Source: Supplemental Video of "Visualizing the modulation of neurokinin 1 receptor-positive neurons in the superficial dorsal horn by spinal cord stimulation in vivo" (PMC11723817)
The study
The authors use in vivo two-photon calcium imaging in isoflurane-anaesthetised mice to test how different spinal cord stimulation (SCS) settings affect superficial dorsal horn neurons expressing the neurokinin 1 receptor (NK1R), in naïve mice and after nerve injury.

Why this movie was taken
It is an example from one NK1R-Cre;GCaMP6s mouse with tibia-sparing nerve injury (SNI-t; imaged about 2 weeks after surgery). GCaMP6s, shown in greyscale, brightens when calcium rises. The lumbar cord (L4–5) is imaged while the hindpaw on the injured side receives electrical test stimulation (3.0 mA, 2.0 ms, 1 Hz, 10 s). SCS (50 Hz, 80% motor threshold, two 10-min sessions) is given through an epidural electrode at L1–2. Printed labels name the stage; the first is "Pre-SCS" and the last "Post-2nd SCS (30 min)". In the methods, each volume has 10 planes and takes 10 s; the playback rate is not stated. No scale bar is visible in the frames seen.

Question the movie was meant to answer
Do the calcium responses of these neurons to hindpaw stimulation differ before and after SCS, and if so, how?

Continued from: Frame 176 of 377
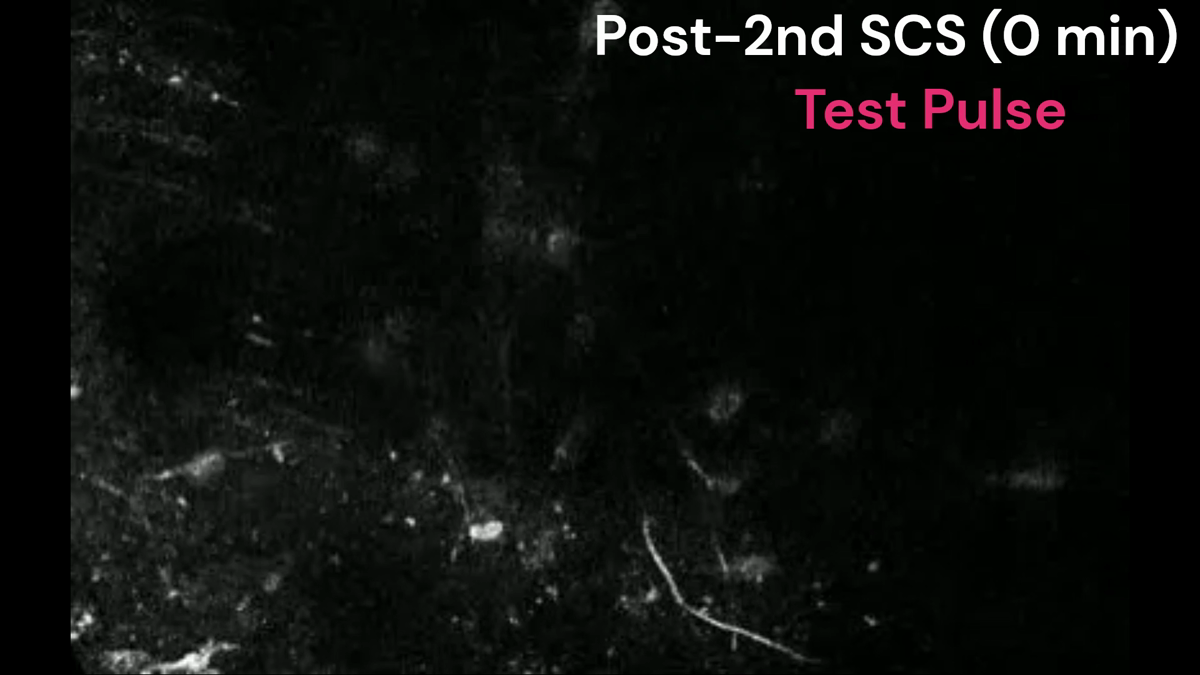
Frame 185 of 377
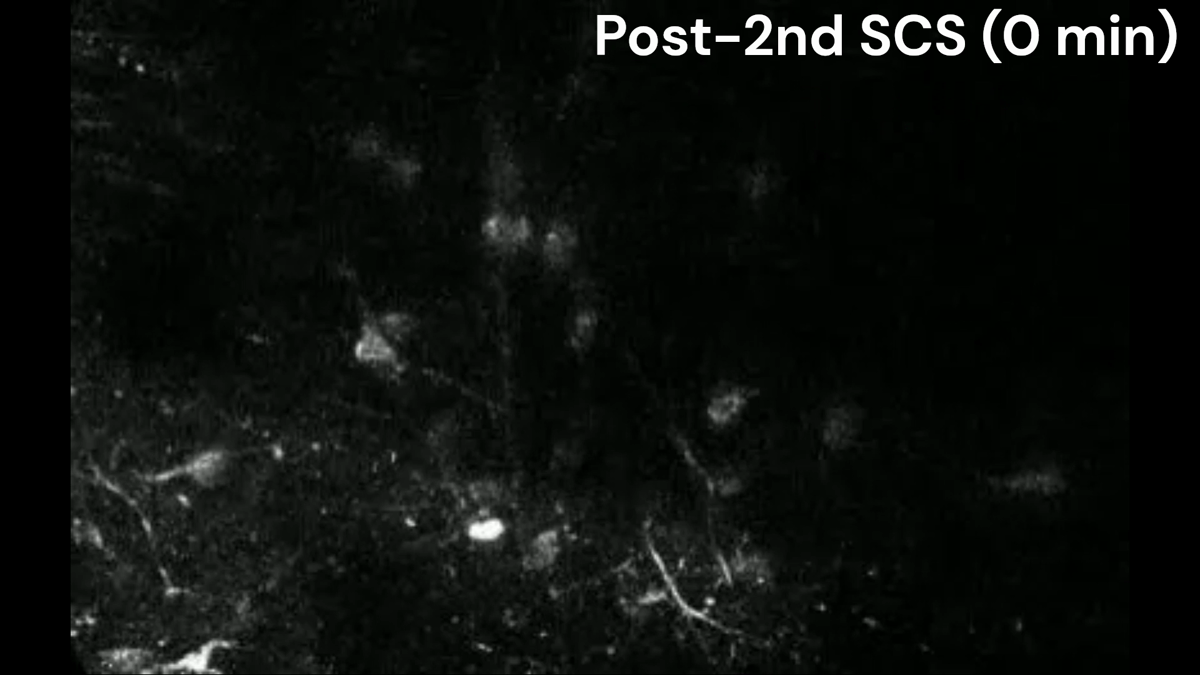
The paw shocks probably now recruit more of the NK1R population, so responsiveness survives right after the second SCS session. In one step under the shock marker, the brightest soma becomes smooth and near-saturated, a triangular soma in the dim tissue lights up with thin processes, and two neighbouring somata stand out as a pair. Allowing for the turn of the field, the triangular one is the spindle cell of the first two recordings and the pair responded then too, so the same cells are driven repeatedly. The ring-like soma and several faint cells brighten as well. Temporal summation of afferent glutamate, perhaps with slower substance P signalling through NK1R, could raise calcium across many cells, but one step cannot separate these. The outermost elongated cell barely changes, so drive remains uneven.

The bright area grows from about 5% to 11%, still well short of the earlier trials. Sampled depth may account for part of that: few parallel fibres are in view, a branching dendrite appears near the band spindle cell, and the long smooth process loses its far end as somata brighten. The marker then goes off over an unchanged image, so recovery has not yet been seen.

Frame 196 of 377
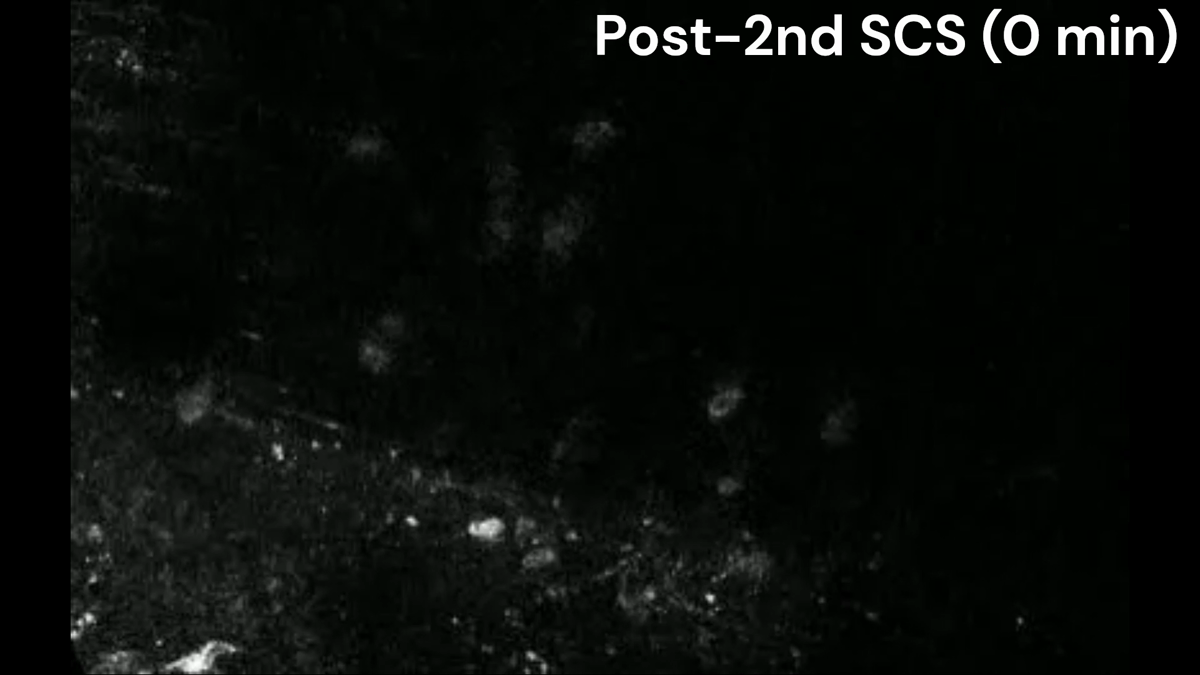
The NK1R population now recovers from the paw shocks in two stages, probably because afferent drive has stopped and pumps and exchangers clear calcium at different rates. In the first step after the marker went off, the triangular soma dims and loses its thin processes, the band spindle cell disappears and the branching dendrite weakens. The paired somata stay visible, while the brightest soma's neighbour, the ring-like soma and a soma below the pair grow brighter. This lag could be afterdischarge, slow substance P signalling or the slow decay of GCaMP6s. In the next step those late cells fade, the outermost elongated cell nearly vanishes and the brightest soma falls from near saturation, so part of its glare was stimulus-linked calcium rather than expression alone.

A rounded soma near the lost band spindle cell returns brighter than it was before the shocks, after fading during them. Inhibition by paw input followed by rebound could do this, but a fine fibre beside it also sharpens, so a change in sampled depth is at least as likely. Recovery right after the second SCS is clear, but its rate cannot be compared with earlier trials.

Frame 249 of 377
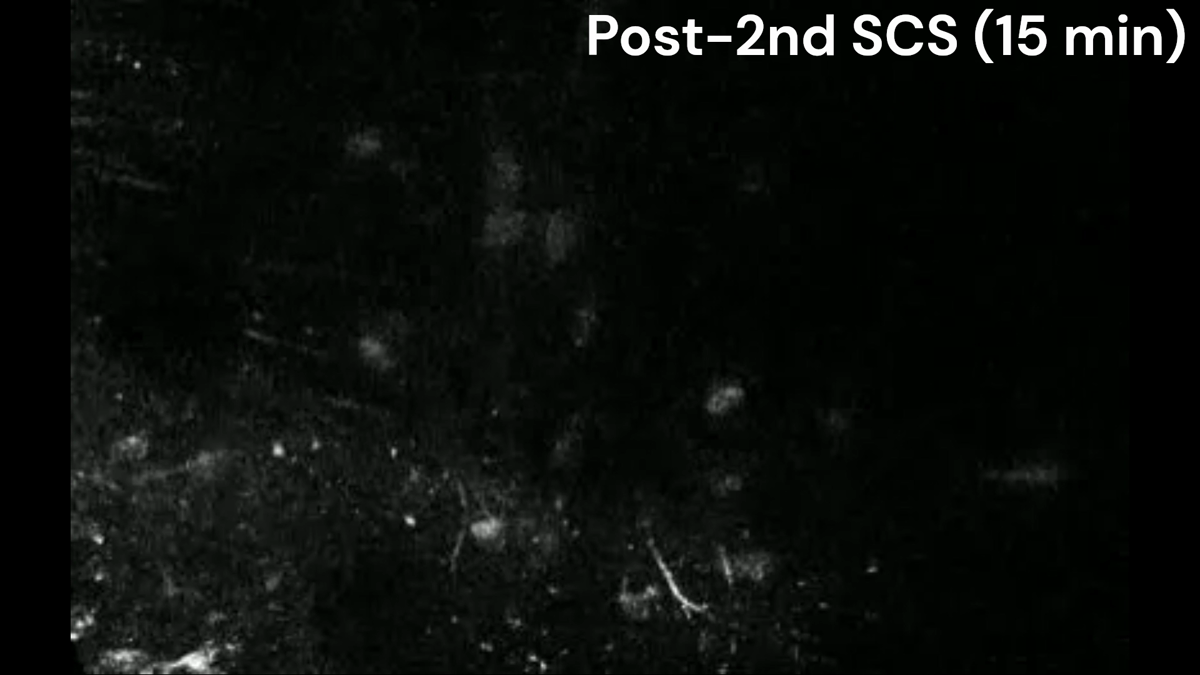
The NK1R neurons finish settling, then a subset activates together about 15 minutes after the second SCS session, so by then they have not been silenced. The ring-like soma dims early in recovery, and the paired somata fade more slowly. The view then stays similar and quiet into the 15-min recording, which keeps the same field. In the last step the ring-like soma, the paired somata and the outermost elongated cell brighten again, and thin dendrites appear beside the band's brightest soma and farther along. Shared afferent drive opening NMDA receptors and voltage-gated channels is the likeliest cause. No shock marker is shown, but this is again the fourth image of its recording, as in every earlier trial, which points to the paw stimulus. The return of familiar cells suggests a repeatable input.

The rounded soma that came back brighter during the last recovery fades again as the band spindle cell faintly reappears with processes. The same pairing occurred in the previous trial, so either paw input inhibits that soma, or the tissue there shifts in depth and part of the apparent recruitment is movement.

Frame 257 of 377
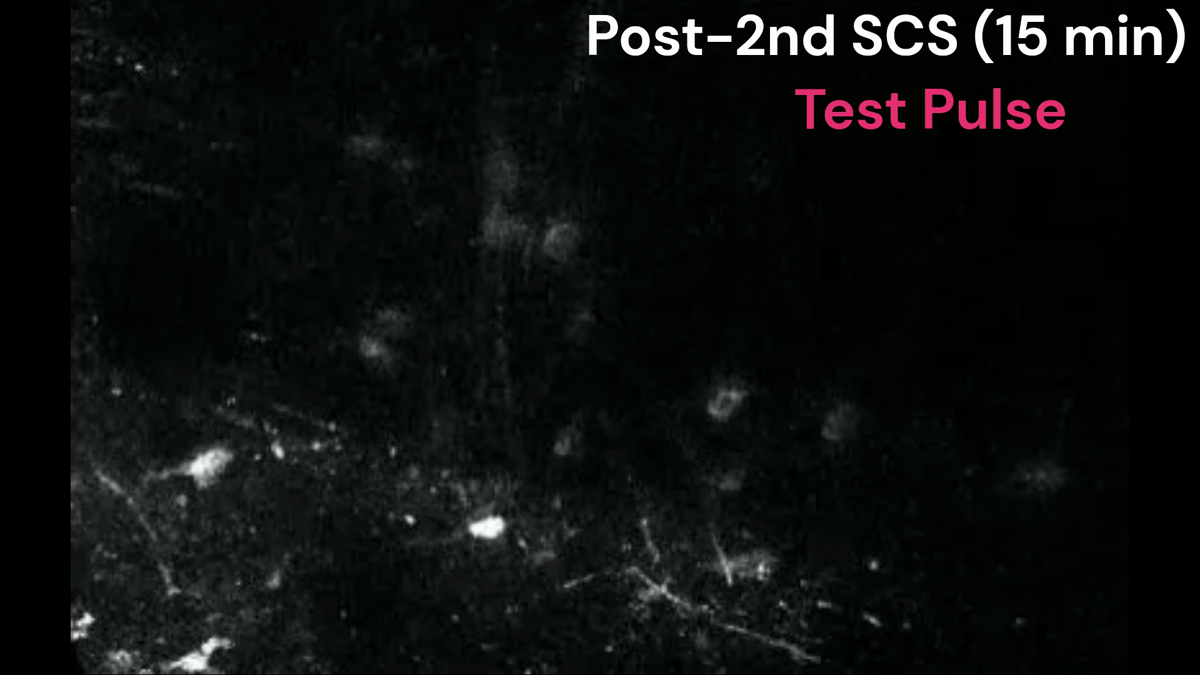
About 15 minutes after the second SCS session, the paw-evoked activation that began in the last note spreads to more NK1R neurons, most likely through sustained firing that keeps calcium entering through voltage-gated channels and NMDA receptors. In one step, the band spindle cell goes from a faint outline to an intense soma with a process, the band's brightest soma becomes smooth and near-saturated again, a soma in the dim tissue beyond the ring-like cell brightens, and one of the paired somata rises further. The bright area doubles, from about 4% to 8% of the tissue. The ring-like soma itself changes little, so recruitment is uneven.

The shock marker then appears over an unchanged image. It comes one whole image after the activation began, later than in the earlier trials, so its offset here probably comes from the labelling rather than the neurons.

Sampled depth also shifts: the thick curved dendrite gives way to a longer branched one, and the outermost elongated cell keeps its brightness but becomes a rounder, diffuse patch. SCS has not abolished responsiveness, though the response again covers less tissue than before SCS.

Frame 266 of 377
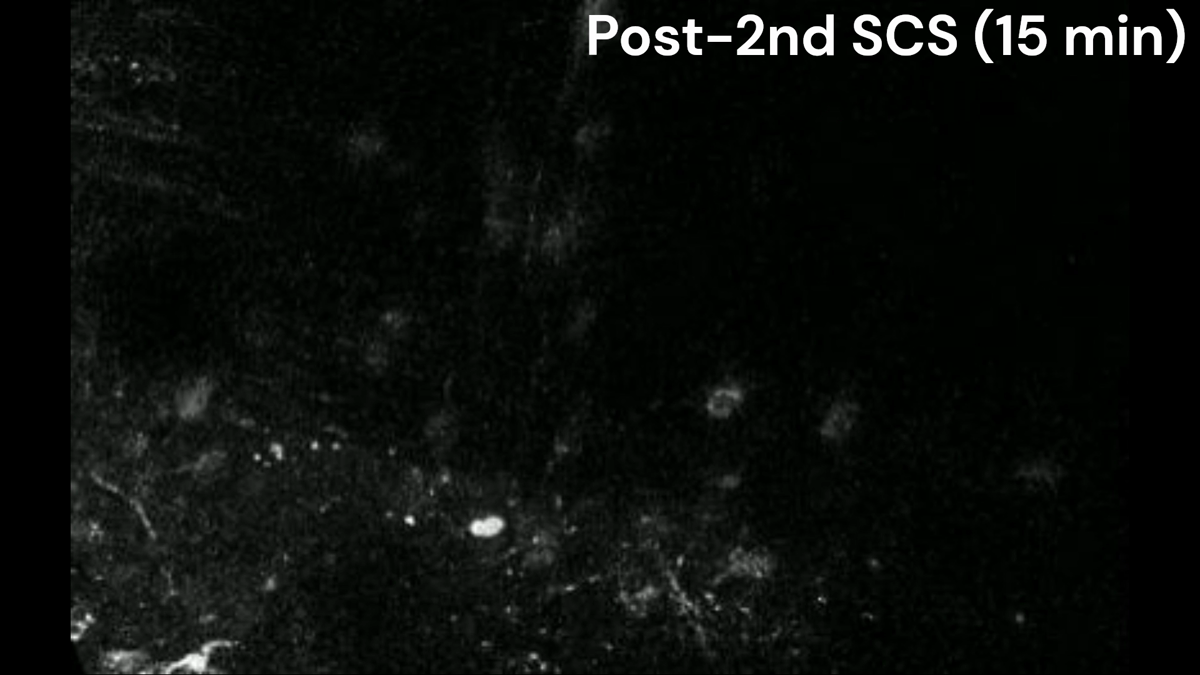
The NK1R neurons begin to quiet, probably because afferent drive has ended and pumps and exchangers are removing calcium. In one step, the band spindle cell falls from intense to a faint remnant without its process, the original spindle cell and the paired somata in the dim tissue weaken, and the long branched dendrite shrinks to fragments. The band's brightest soma stays near-saturated, and the ring-like soma and the one beyond it change little, so the decline is uneven. The marker then goes off over the same image.

This is the sixth image of the recording, the one in which activity also declined in the earlier trials. The marker still shows over it only because it came on late in this trial, so the fall beneath it is not evidence of a shorter response or stronger inhibition after SCS.

The rounded soma near the band spindle cell has returned brighter, as it did after the previous shocks, while beaded fibres come and go. This repeated exchange could be inhibition and rebound, or local movement in depth timed to the shocks, so the band spindle cell's dimming cannot be read as calcium loss alone.

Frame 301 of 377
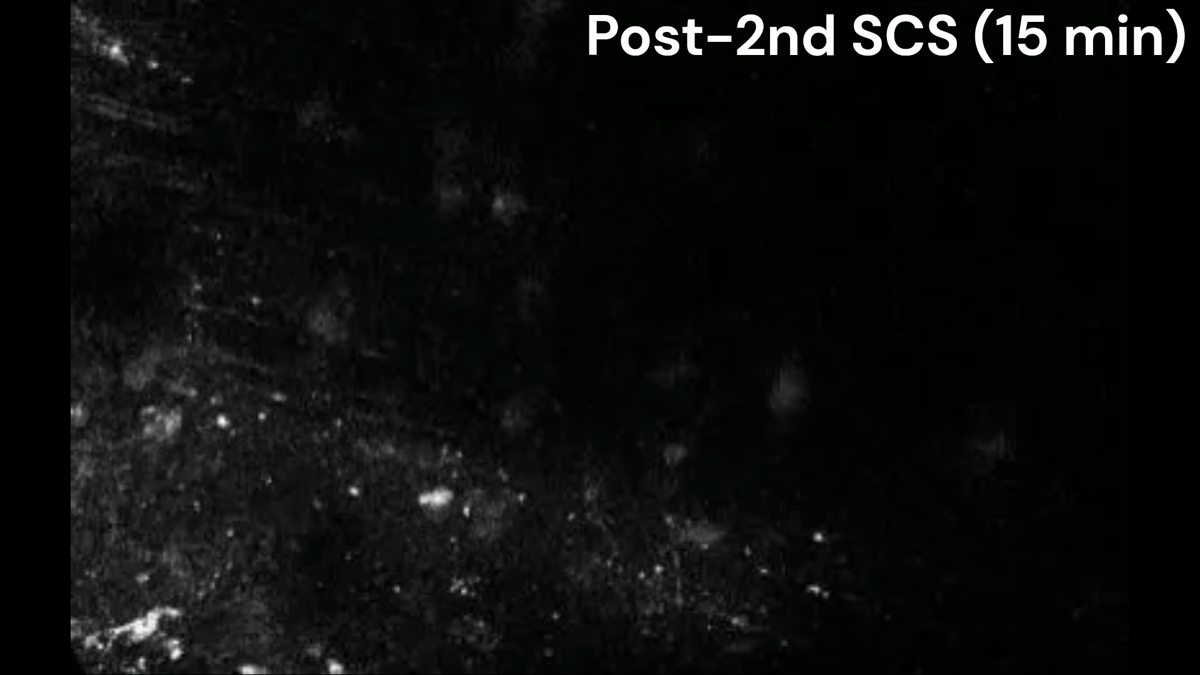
The NK1R neurons recover unevenly after the paw shocks, probably because cells clear calcium at different rates and some may keep firing. The band's brightest soma falls from near saturation to moderate brightness, as pumps and exchangers would produce. In that same step, a soma farther along the band flares beside a thick dendrite, then fades. Another soma, below the ring-like cell and almost dark during the shocks, rises over the following images and stays bright to the end of the recording while the ring-like cell dims. Afterdischarge or delayed substance P signalling could drive such late rises, as could spontaneous activity unrelated to the shocks. Beaded fibres alternate between images, so sampled depth contributes as well.

The final step is not calcium signalling. Recognisable cells all shift together by about the same amount without turning, the ring-like soma nearly disappears, the late soma is no longer bright, and new somata and puncta emerge. Ten images of this recording have played, so the movie has most likely switched to another recording of the repositioned cord, with its label lagging as at the second-SCS transition. Dimming across this step should not be read as SCS inhibition.

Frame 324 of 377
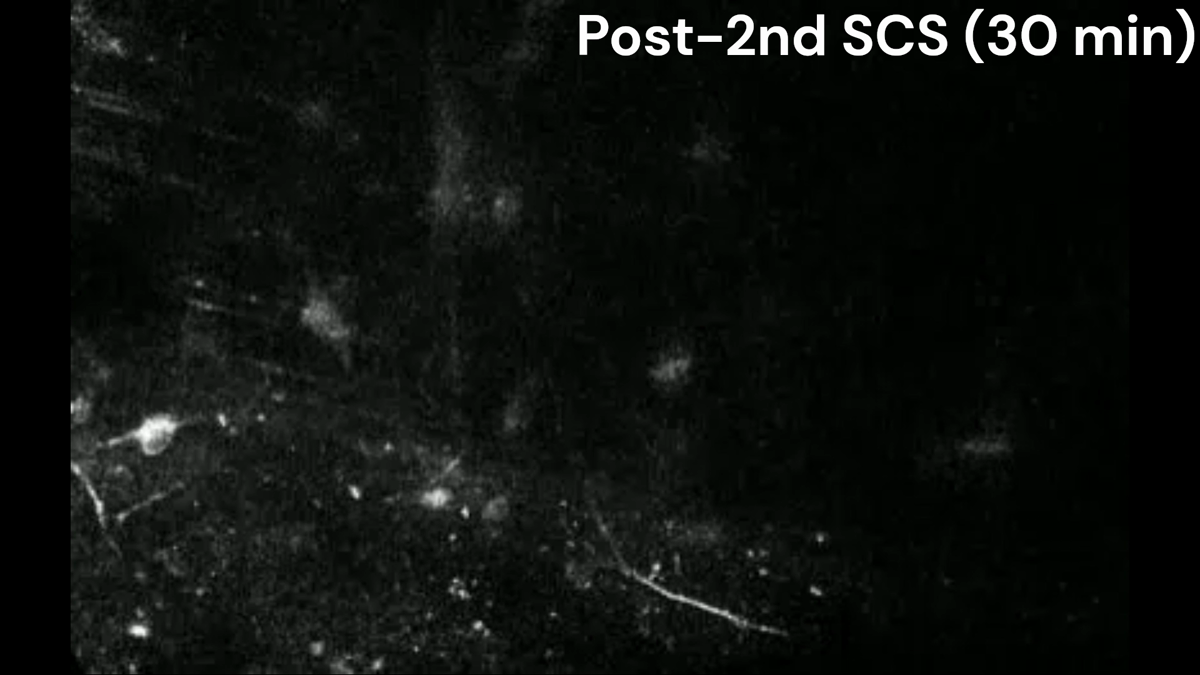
About 30 minutes after the second SCS session, the NK1R neurons stay quiet at first, then a subset activates in one step, so SCS has not silenced them by then. Through the early images the somata are dim and a few fade as parallel fibres sharpen. Then a cell, probably the spindle cell, becomes intensely bright with processes at both poles, two somata in the dim tissue brighten, and a long dendrite appears farther along the band. Shared afferent drive opening NMDA receptors and voltage-gated channels is the likeliest cause. No shock marker is showing, but brightening has preceded it in earlier trials.

Recruitment is uneven: a small bright soma in the band gains only a short process, and another in the dim tissue fades away. An irregular bright structure at the field's edge is lost as the dendrite appears, so a change in sampled depth contributes.

The shifted view left open last time carries on under the new label, so it was most likely the switch to this recording.

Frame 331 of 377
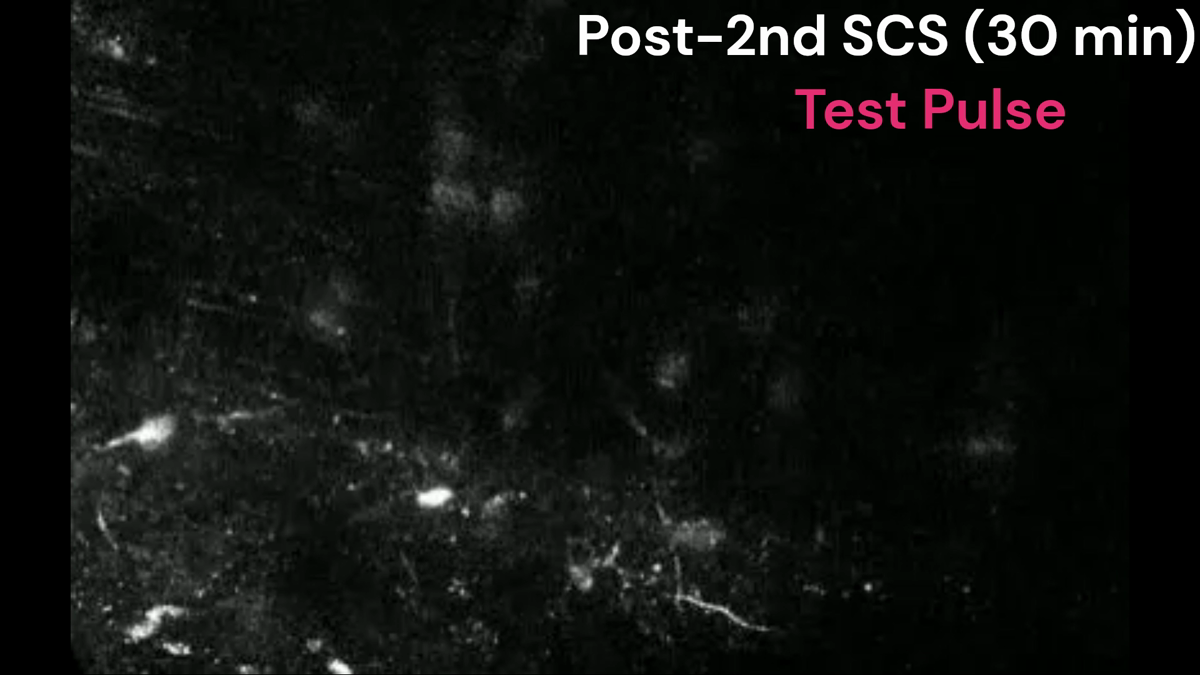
Thirty minutes after the second SCS session, paw-evoked drive probably still reaches an uneven set of NK1R neurons. The cells do not change when the shock marker appears; then, in one step under it, the small soma in the band becomes smooth and near-saturated, a soma farther along brightens, and another beside it appears with a short branched process. The paired somata become clearer, and two very faint somata emerge in the dim tissue. Continued calcium entry as shocks summate could produce this, perhaps with slower substance P signalling. The small soma's weak change last time was therefore probably a late response rather than lack of recruitment.

The band spindle cell loses its rounded lower bulge but stays intense, two distant somata fade, and the long dendrite loses its near end while the thick, curved structures at the field's edge return. Those changes of shape point to a change in sampled depth.

The response persists but stays small: about 7% of the tissue brightens, against roughly 30% before SCS, and matched sites rise about half as much on average. The field has been repositioned twice since then, so SCS is only one possible cause.

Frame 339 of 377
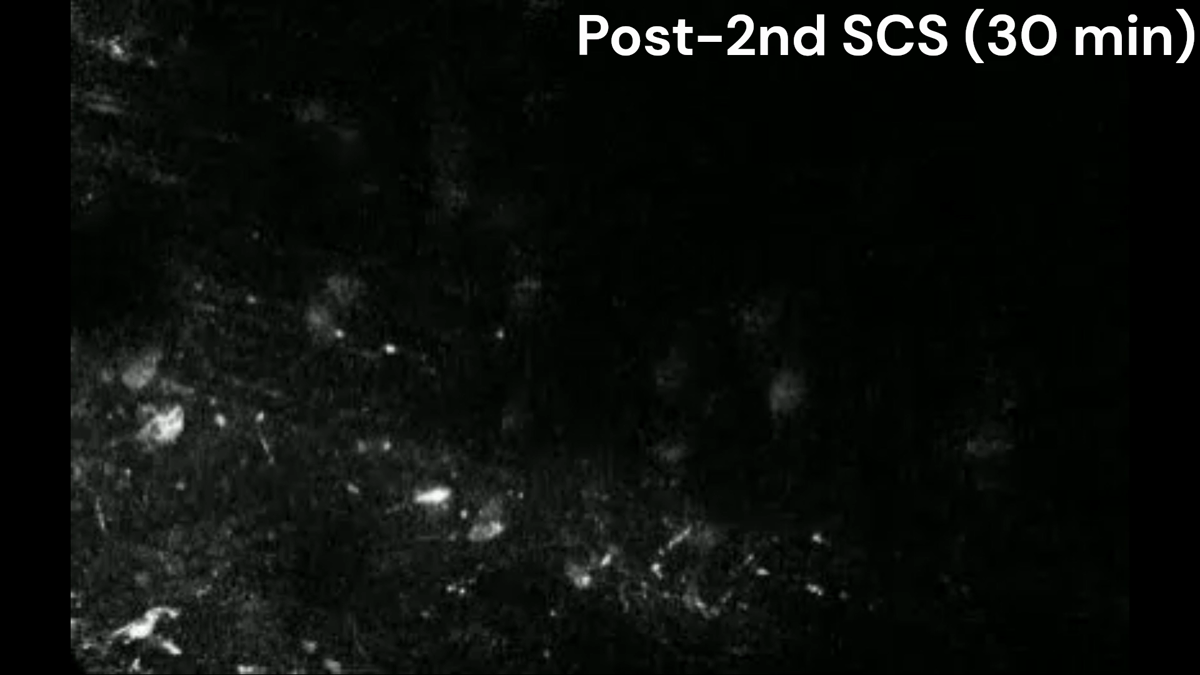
The NK1R population falls back from its paw-evoked state, probably because afferent glutamate release stops and pumps and exchangers clear calcium. The shock marker goes off over unchanged cells; then, in one step, the paired somata nearly vanish, the long dendrite breaks into faint fragments and the soma beside it fades into the haze. The band's small soma stays bright, so its calcium may clear more slowly or it may still be firing. Its neighbour and a soma in the dim tissue brighten instead, which could be afterdischarge or slow substance P signalling.

The band spindle cell takes on a mottled, rounded form almost in its place, and a separate rounded soma beside it, dim during the shocks, returns brighter. This soma did the same after both earlier post-second-SCS trials. Inhibition by paw input with rebound could explain it, but the spindle cell's changed profile and new beads along fine fibres show that sampled depth also changes locally, so the late brightening may partly reflect that. Recovery therefore still occurs 30 minutes after the second SCS session, but one coarse step gives no decay rate to compare with pre-SCS.

